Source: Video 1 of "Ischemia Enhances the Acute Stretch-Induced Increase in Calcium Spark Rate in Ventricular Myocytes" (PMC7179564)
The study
The authors isolate single ventricular myocytes from the hearts of adult male C57BL/6J mice, stretch them along their axis with carbon fibers, and measure calcium sparks (brief local releases of calcium from the sarcoplasmic reticulum) and reactive oxygen species in normal or simulated ischemia solution.

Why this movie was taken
It is the example cell in normal Tyrode, the control solution. The cell is quiescent (not paced) and loaded with Fluo-4 (green, brighter when calcium rises). Single panel, two-dimensional confocal imaging, acquired at 30 frames per second at about 22 °C. A 10 µm wide carbon fiber is attached near each end of the cell; in spark experiments one is stiff and held still and the other is compliant and moved by 20 µm at its mount. Sparks were counted between the fibers. The protocol covers before, during and after a 15 s stretch. No clock, scale bar or stretch mark is visible in the two frames seen; playback speed and the frames of stretch and release are not stated.

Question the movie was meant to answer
Does the occurrence of calcium sparks differ before, during and after axial stretch, and if so, how?

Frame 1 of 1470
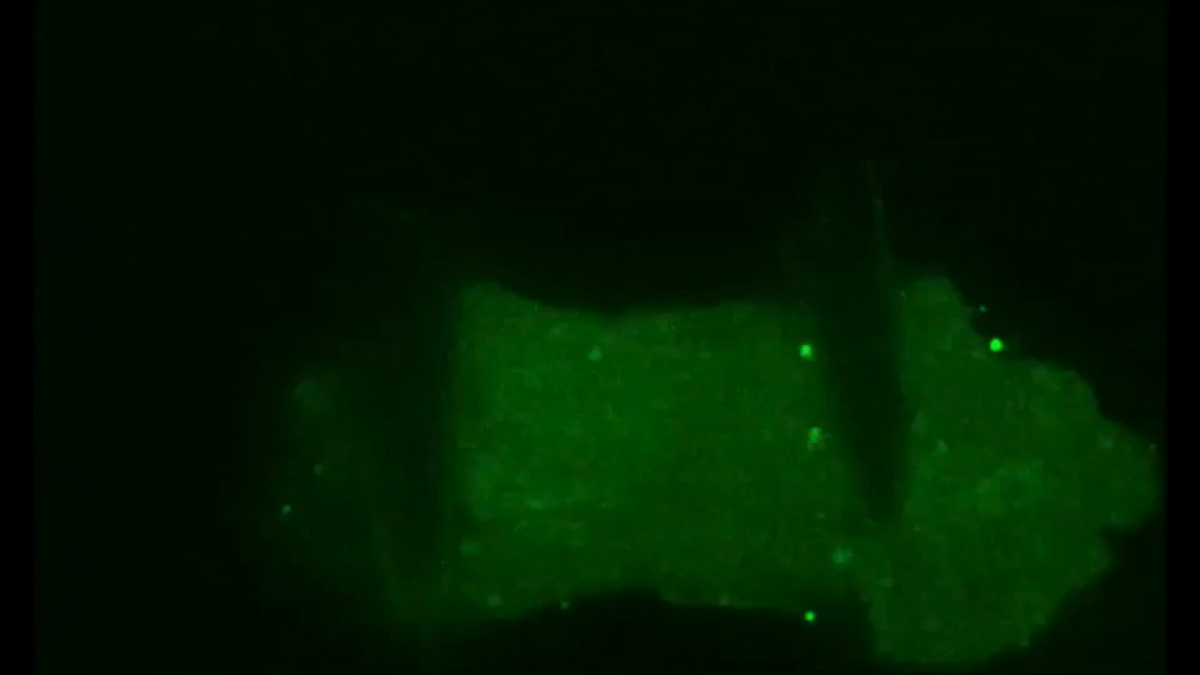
This is a single mouse ventricular myocyte at rest, its calcium held in the sarcoplasmic reticulum (SR) by the SERCA pump. In a beating cell, an action potential opens L-type channels in the t-tubules, and the entering calcium triggers nearby clusters of ryanodine receptors (RyR2) to release SR calcium together, which drives contraction. Without pacing, a cluster occasionally opens by chance, giving a calcium spark that is typically about 2 µm wide and gone within tens of milliseconds, so only one or a few frames at 30 per second. The experiment asks whether axial strain alters the chance of such openings. In other work, stretch acts on RyR2 through microtubules and NOX2-derived reactive oxygen species.

The cell appears quiescent, with low, fairly even Fluo-4 signal between the two fibers, which cross it as dark bands, and no calcium wave. The waisted sides between the fibers may reflect how they grip the cell, but one frame cannot show whether it is already stretched. Several bright puncta lie near one fiber and at the cell margin. Those at or beyond the edge are probably dye aggregates or debris, while those inside could be sparks or dye-filled organelles; only their disappearance within a few frames would identify sparks.

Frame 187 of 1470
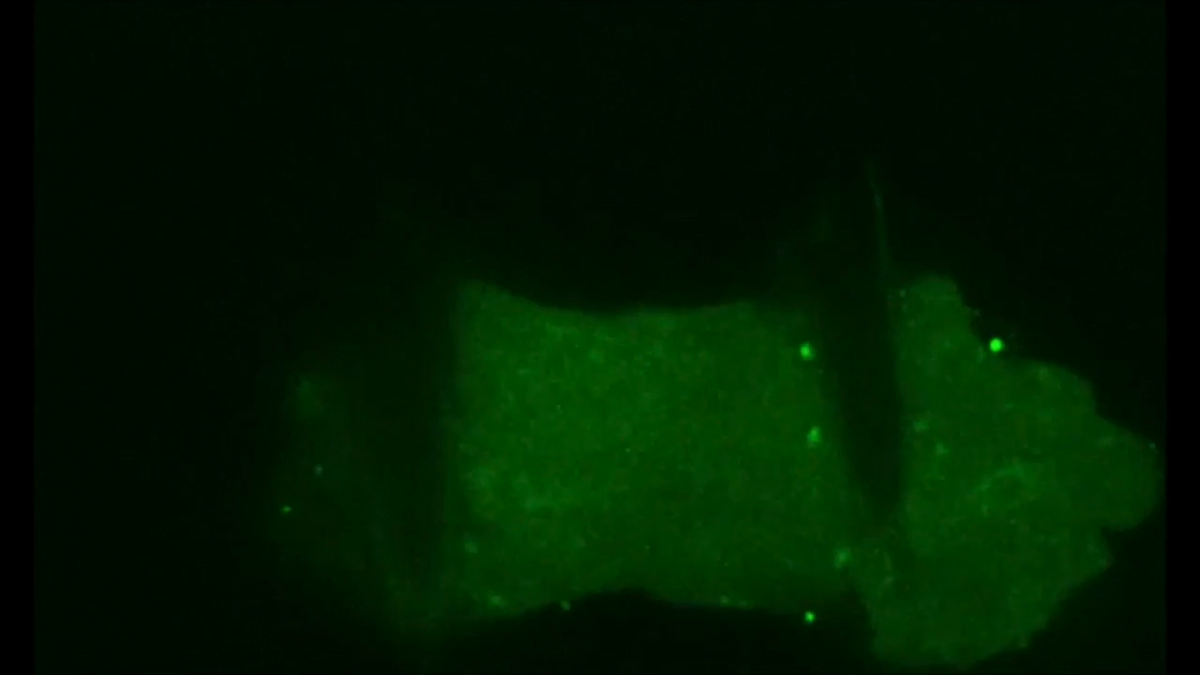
The myocyte stays mechanically at rest, but its SR is not silent: isolated RyR2 clusters open now and then and give calcium sparks between the fibers. At frame 79 a soft Fluo-4 patch appears toward the lower margin, and at 166 another just below the bright puncta beside one fiber. Each rises by about 20% of the local signal within 0.1 s, roughly halves in the next 0.2 s and is then lost, as expected when a cluster opens briefly and the calcium diffuses, binds buffers and is pumped back by SERCA. Several weaker patches behave alike, and one stronger flash lies in the lobe beyond the fiber at 136. Neighbouring clusters are not recruited, since no wave or contraction follows.

The fibers hold the same spacing and the cell outline is unchanged, so these sparks belong to the unstretched baseline. The bright puncta beside one fiber and along the margin keep their positions and brightness, which favors dye trapped in organelles or stuck to the surface. A fainter spot near the upper edge between the fibers also persists, as a fixed structure would.

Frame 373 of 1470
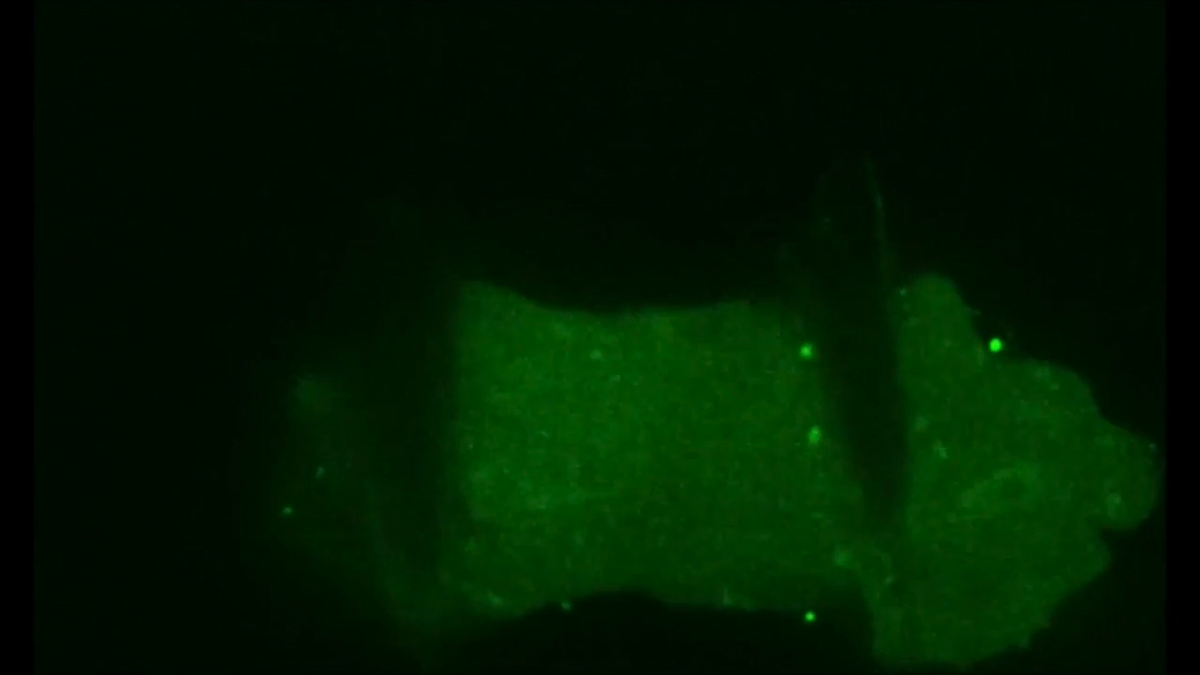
The myocyte stays mechanically unchanged, with the fibers at the same spacing and sarcomeres presumably at the same length, while RyR2 clusters go on releasing calcium one site at a time. Between the fibers, the clearest spark arises at frame 265 beside the upper punctum near one fiber: Fluo-4 jumps there by about a quarter within 0.1 s and fades over the next few tenths of a second while the punctum itself persists. Two weaker sparks, at 301 and 328, come from the same place in the half nearer that fiber, so one release site probably fires repeatedly.

In the lobe beyond the fiber, a site close to the bright marginal punctum flashes at 190, 238 and 295, and the patch near the cell end at 373 is absent 0.1 s earlier, so these too behave as sparks, although they lie outside the counted region. Repeated firing from one site shows that its SR store refills and its RyR2 channels recover within a second or two. Fluo-4 shows no wave, which fits an SR that is not overloaded, as expected in normal Tyrode, although SR load is not measured here. The faint spot near the upper edge still looks like a fixed structure.

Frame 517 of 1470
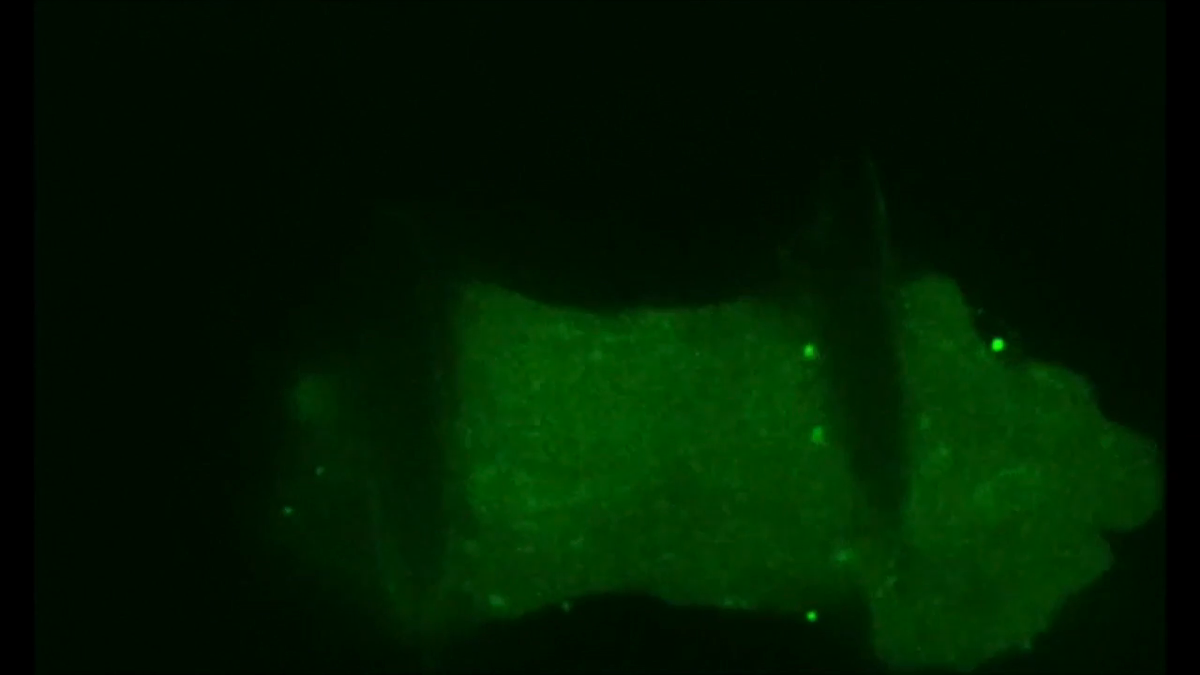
The myocyte gives its strongest baseline release of calcium shortly before the mechanical load begins to change. At frame 496 a soft Fluo-4 patch brightens by about 40% at the lower margin between the fibers, in the half nearer one of them, and decays over roughly half a second. At 508 a broader, weaker patch rises and fades at the site that sparked at 301 and 328. The cell is not yet moving in either case, so RyR2 clusters are opening spontaneously at resting length. In the lobe, the site near the cell end that flashed at 373 fires again at 436, which supports a spark there over a fixed structure.

Only in the current frame is there a hint of load. The puncta beside one fiber hold still through 514, then move together slightly away from the other fiber, lengthening the cell between the fibers by about 1% at most. It could be the compliant fiber starting to pull, in which case sarcomeres would begin to lengthen and strain the microtubules and t-tubules near RyR2; drift could look the same. Fluo-4 shows no wave, so release has not become cell-wide.

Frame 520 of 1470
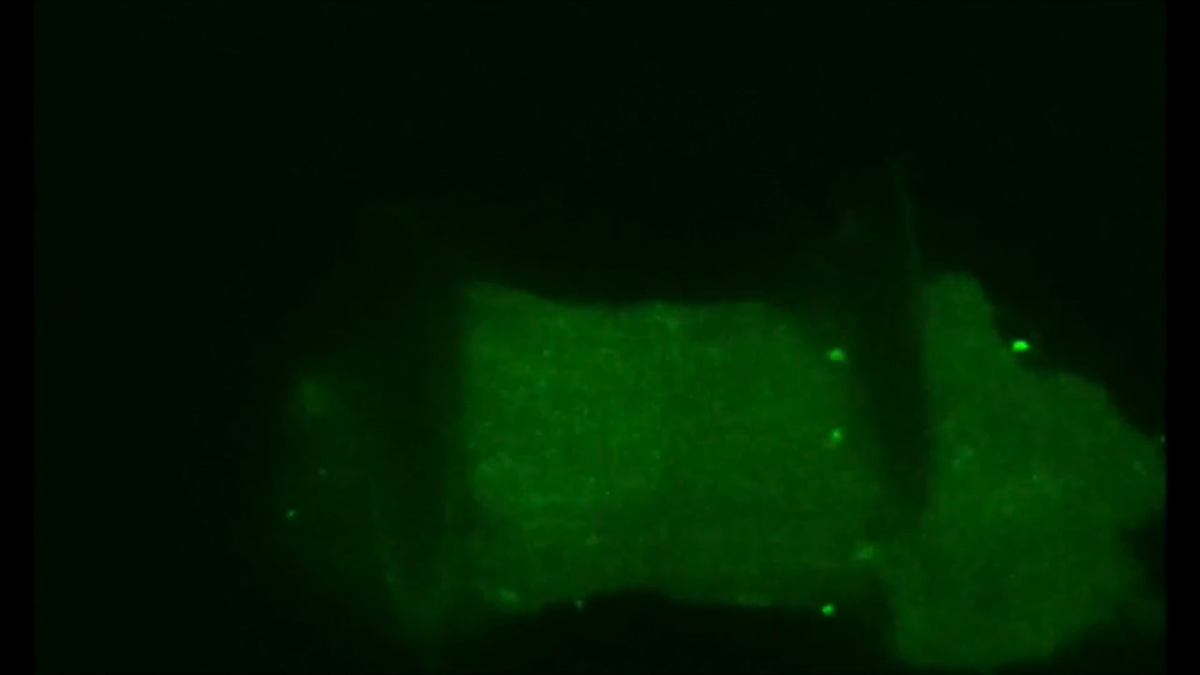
The myocyte is now being stretched, confirming that the small shift at frame 517 was probably the start of the pull. One fiber and its attached cell end move away from the other fiber, which shifts only slightly, so the cell between them lengthens by roughly 5%. Most of this happens by frame 519, with little further movement by 520, though the pull may not be over. Much of the 20 µm mount movement is probably taken up by bending of the compliant fiber.

Sarcomeres in this segment should lengthen on average, extending titin and loading the microtubules around the t-tubules and SR. That load could raise RyR2 opening, directly or through NOX2.

Fluo-4 shows no wave or global rise, so the pull itself does not trigger cell-wide release. The bright puncta travel with the cell, including the one at its outer margin, so they are attached structures. Because fine texture shifts with strain and perhaps focus, new specks here cannot yet be called sparks.

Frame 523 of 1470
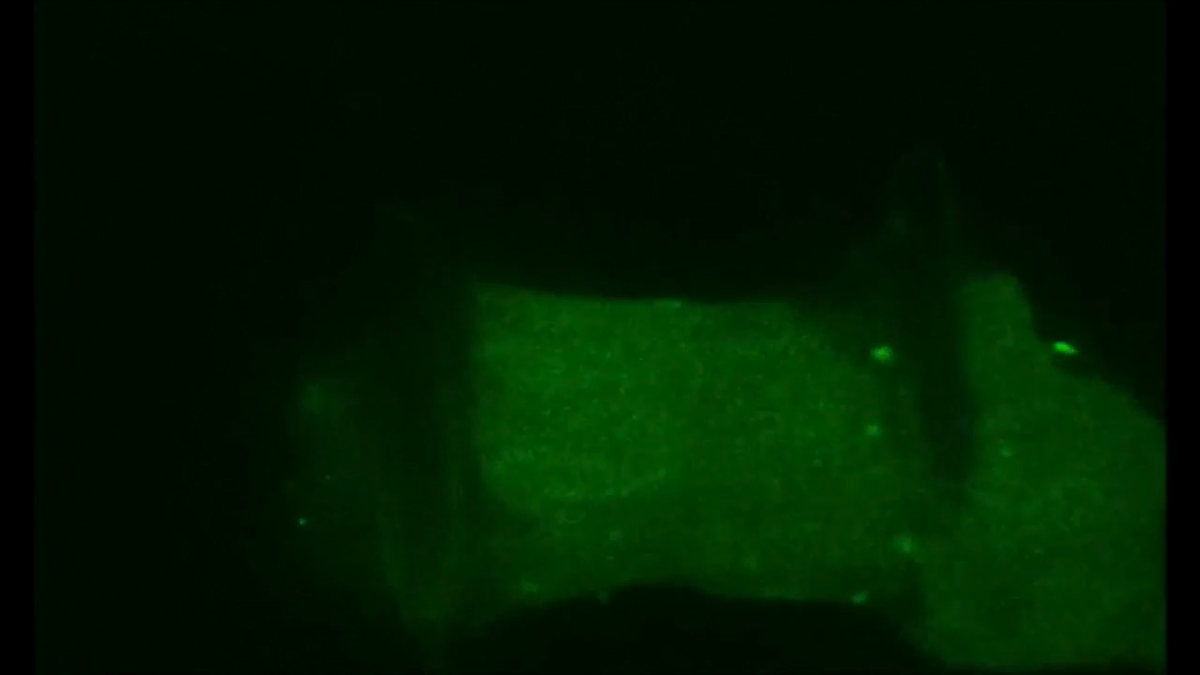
The stretch continues, so the small movement by frame 520 was only part of the pull. The myocyte segment between the fibers lengthens by about another 7%, roughly 12% in total, with almost all of the new movement done by frame 522. Displacement falls from the pulled fiber through mid-cell to the other fiber, which yields slightly because the taut cell transmits force to it. The lobe beyond the pulled fiber is carried along without obvious lengthening, so the strain lies mainly between the fibers. Near the pulled fiber the cell narrows by a few percent, as expected if its volume is conserved.

Sarcomeres should now be longer on average, with titin and microtubules under more tension. Still, Fluo-4 shows no wave or global rise, so stretch has not triggered cell-wide release. The texture between the fibers looks more granular, but strain and a changed focal plane could cause that. Any RyR2 response needs to be judged once the cell holds still.

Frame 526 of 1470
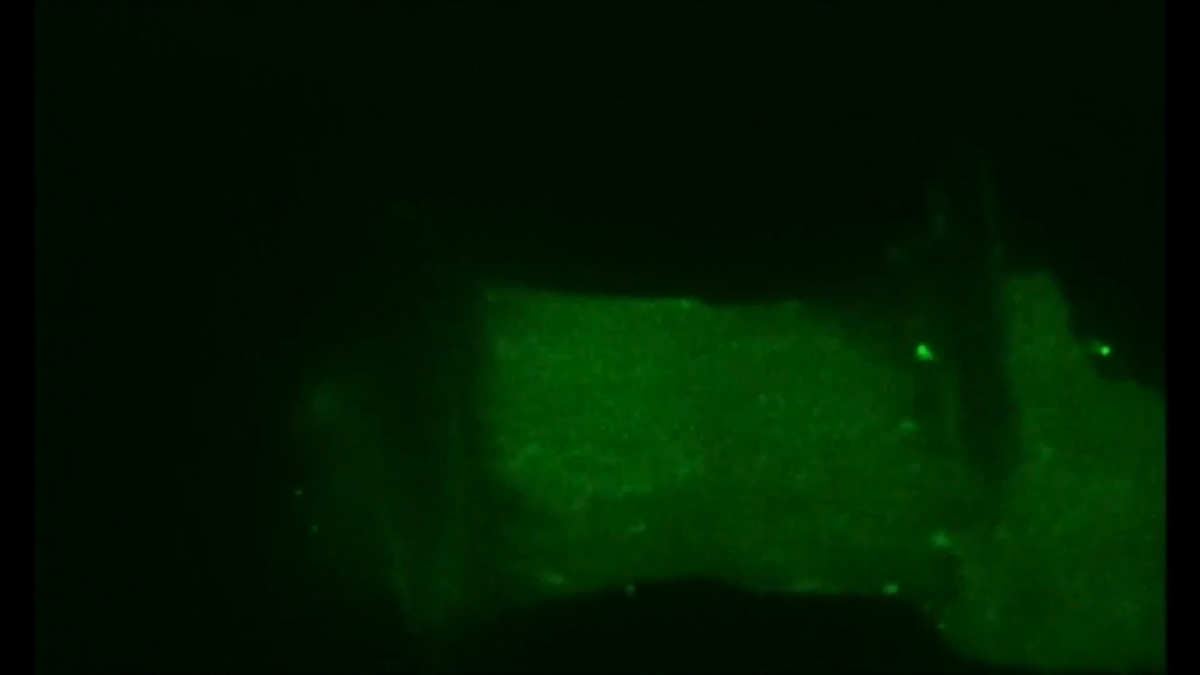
The pull goes on. The myocyte lengthens between the fibers by about another 5-7%, bringing the total to just under 20%, and it narrows by a further few percent as expected if its volume is conserved. Almost all of this happens by frame 525. The extension has advanced in jumps about three frames apart, which may reflect repeated video frames, so its rate cannot be read directly.

Strain is uneven: attached puncta separate by roughly a tenth along the upper half beside the pulled fiber but by only a few percent along much of the lower margin. Sarcomeres, microtubules and RyR2 clusters therefore probably carry different loads across the segment. The other fiber's attachment is again dragged a little toward the pull, showing that the cell transmits tension and keeps its grip.

Fluo-4 shows no wave or global rise. Several specks simply travel with the cell, and small brightness changes could be focus, so no spark response can be claimed yet.

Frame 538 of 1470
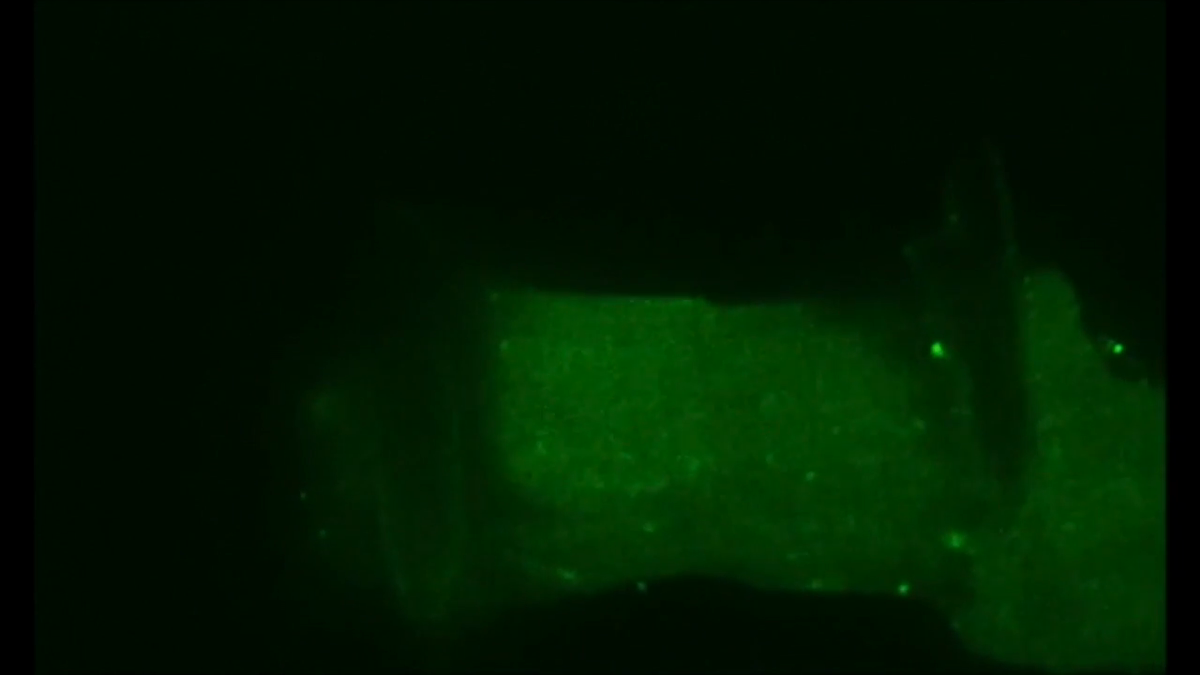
The pull is ending: the myocyte lengthens between the fibers by only about another 2%, bringing the total to about 20%. The pulled fiber and its attached puncta slow steadily, with about half of their movement done by frame 528 and almost none after 534, so the cell is probably entering the held stretch. Much of this late movement is shared by the whole segment, and the opposite end is also dragged slightly toward the pull. Both attachments therefore still transmit force, balanced mainly by passive elements such as titin in a cell without a calcium-driven contraction.

Fluo-4 shows no wave or sustained global rise. A small spot between the fibers, in the half nearer the pulled one, is evident by frame 528, faint at 534 and bright again at 538, moving with the cell. That outlasts a single spark. It is probably an attached structure brought into focus, though repeated RyR2 release at one site remains possible. The steadier cell now makes sparks easier to distinguish from motion.

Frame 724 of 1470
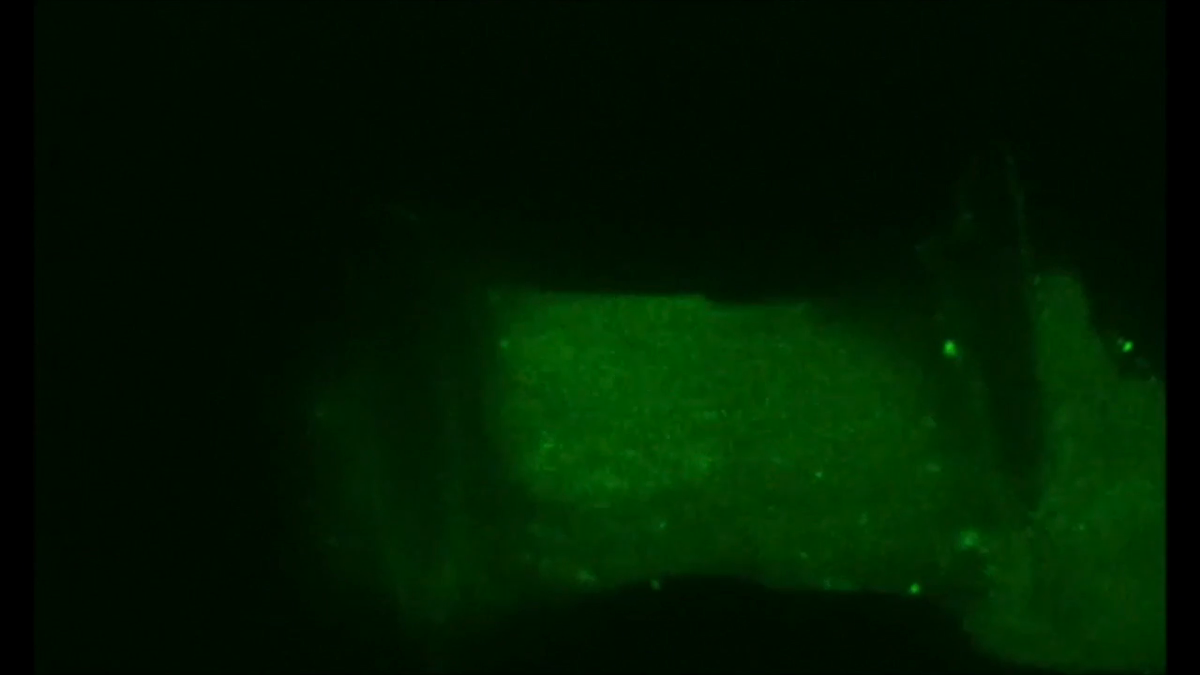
The myocyte is now held in stretch and creeps slowly, while single RyR2 clusters continue to release calcium. Between the fibers, a patch under the upper margin brightens at frames 604-607 and fades within about half a second; others appear toward the lower margin at 631 and near the persistent small spot at 700. Each rises by about 15%, comparable with the weaker sparks before stretch. In the lobe beyond the pulled fiber, outside the counted region, a much stronger flash at 565 raises Fluo-4 by nearly half and is largely gone 0.2 s later. Neighbouring clusters are not recruited, so sustained strain has not turned local release into a wave.

The segment between the fibers lengthens by only about another 1-2%, with more than half of the pulled fiber's movement done by frame 569. Such decelerating creep is what viscoelastic relaxation would give: as titin and microtubules relax under load, the bent compliant fiber straightens. Gradual slip at an attachment could look similar. Fluo-4 drifts up by a few percent during the hold, too slowly for sparks; a small rise in resting calcium, continuing dye conversion or slow focus change could cause it. The small spot noted at 538 moves with the cell and remains a fixed structure.

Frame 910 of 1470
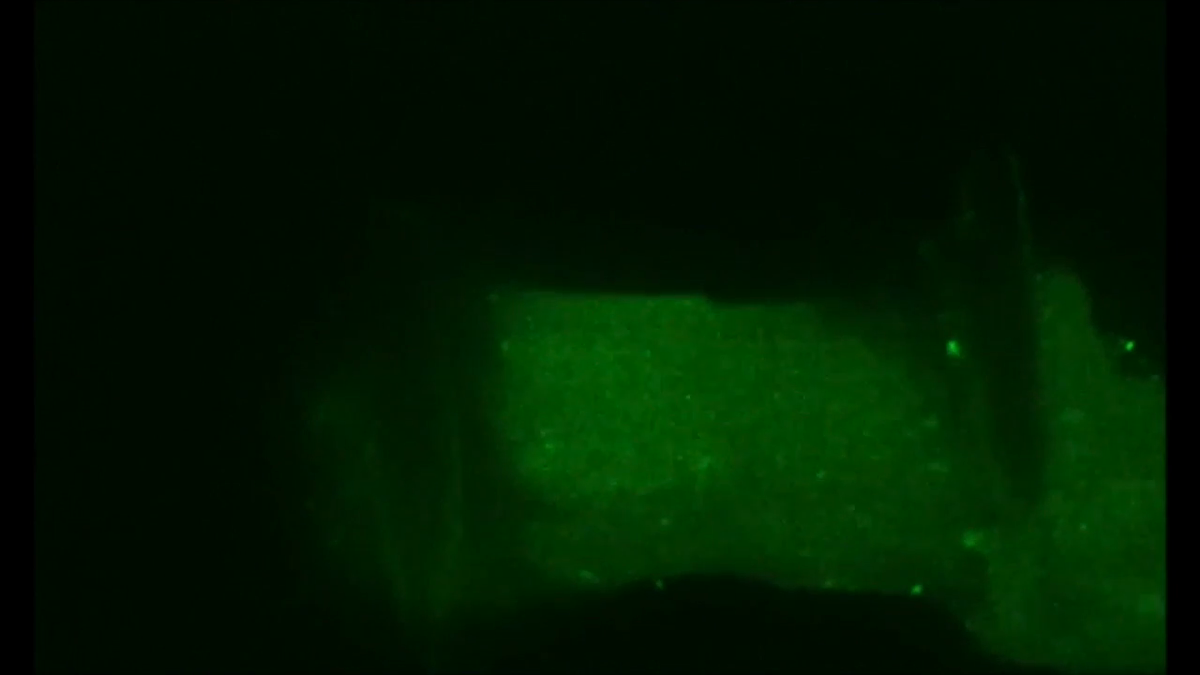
The myocyte is held at an almost steady stretched length and its RyR2 clusters keep sparking locally. Between the fibers, sparks arise at frame 751 in the half nearer the pulled fiber and at 766 beside the persistent small spot. The second is the clearest of the hold in this region: Fluo-4 rises by about 20% within 0.1 s and falls back over about 0.4 s, while the small spot stays, which separates transient release from fixed structure.

In the lobe beyond the pulled fiber, a site near the visible end flashes at 730, 787, 844 and 910. Each time it rises and falls within a few tenths of a second, so it is best read as one release site firing about every 2 s, in line with SR refilling and RyR2 recovery between openings. A stronger release at 856, in the lobe close to the fiber, raises Fluo-4 by about 40% and decays over half a second. These lie outside the counted region.

The segment lengthens by well under 1%, as expected when viscoelastic relaxation nears completion; tension is probably borne mainly by titin, with microtubules perhaps still strained. No wave develops, although the cell's Fluo-4 signal continues its slow drift upward by a few percent.

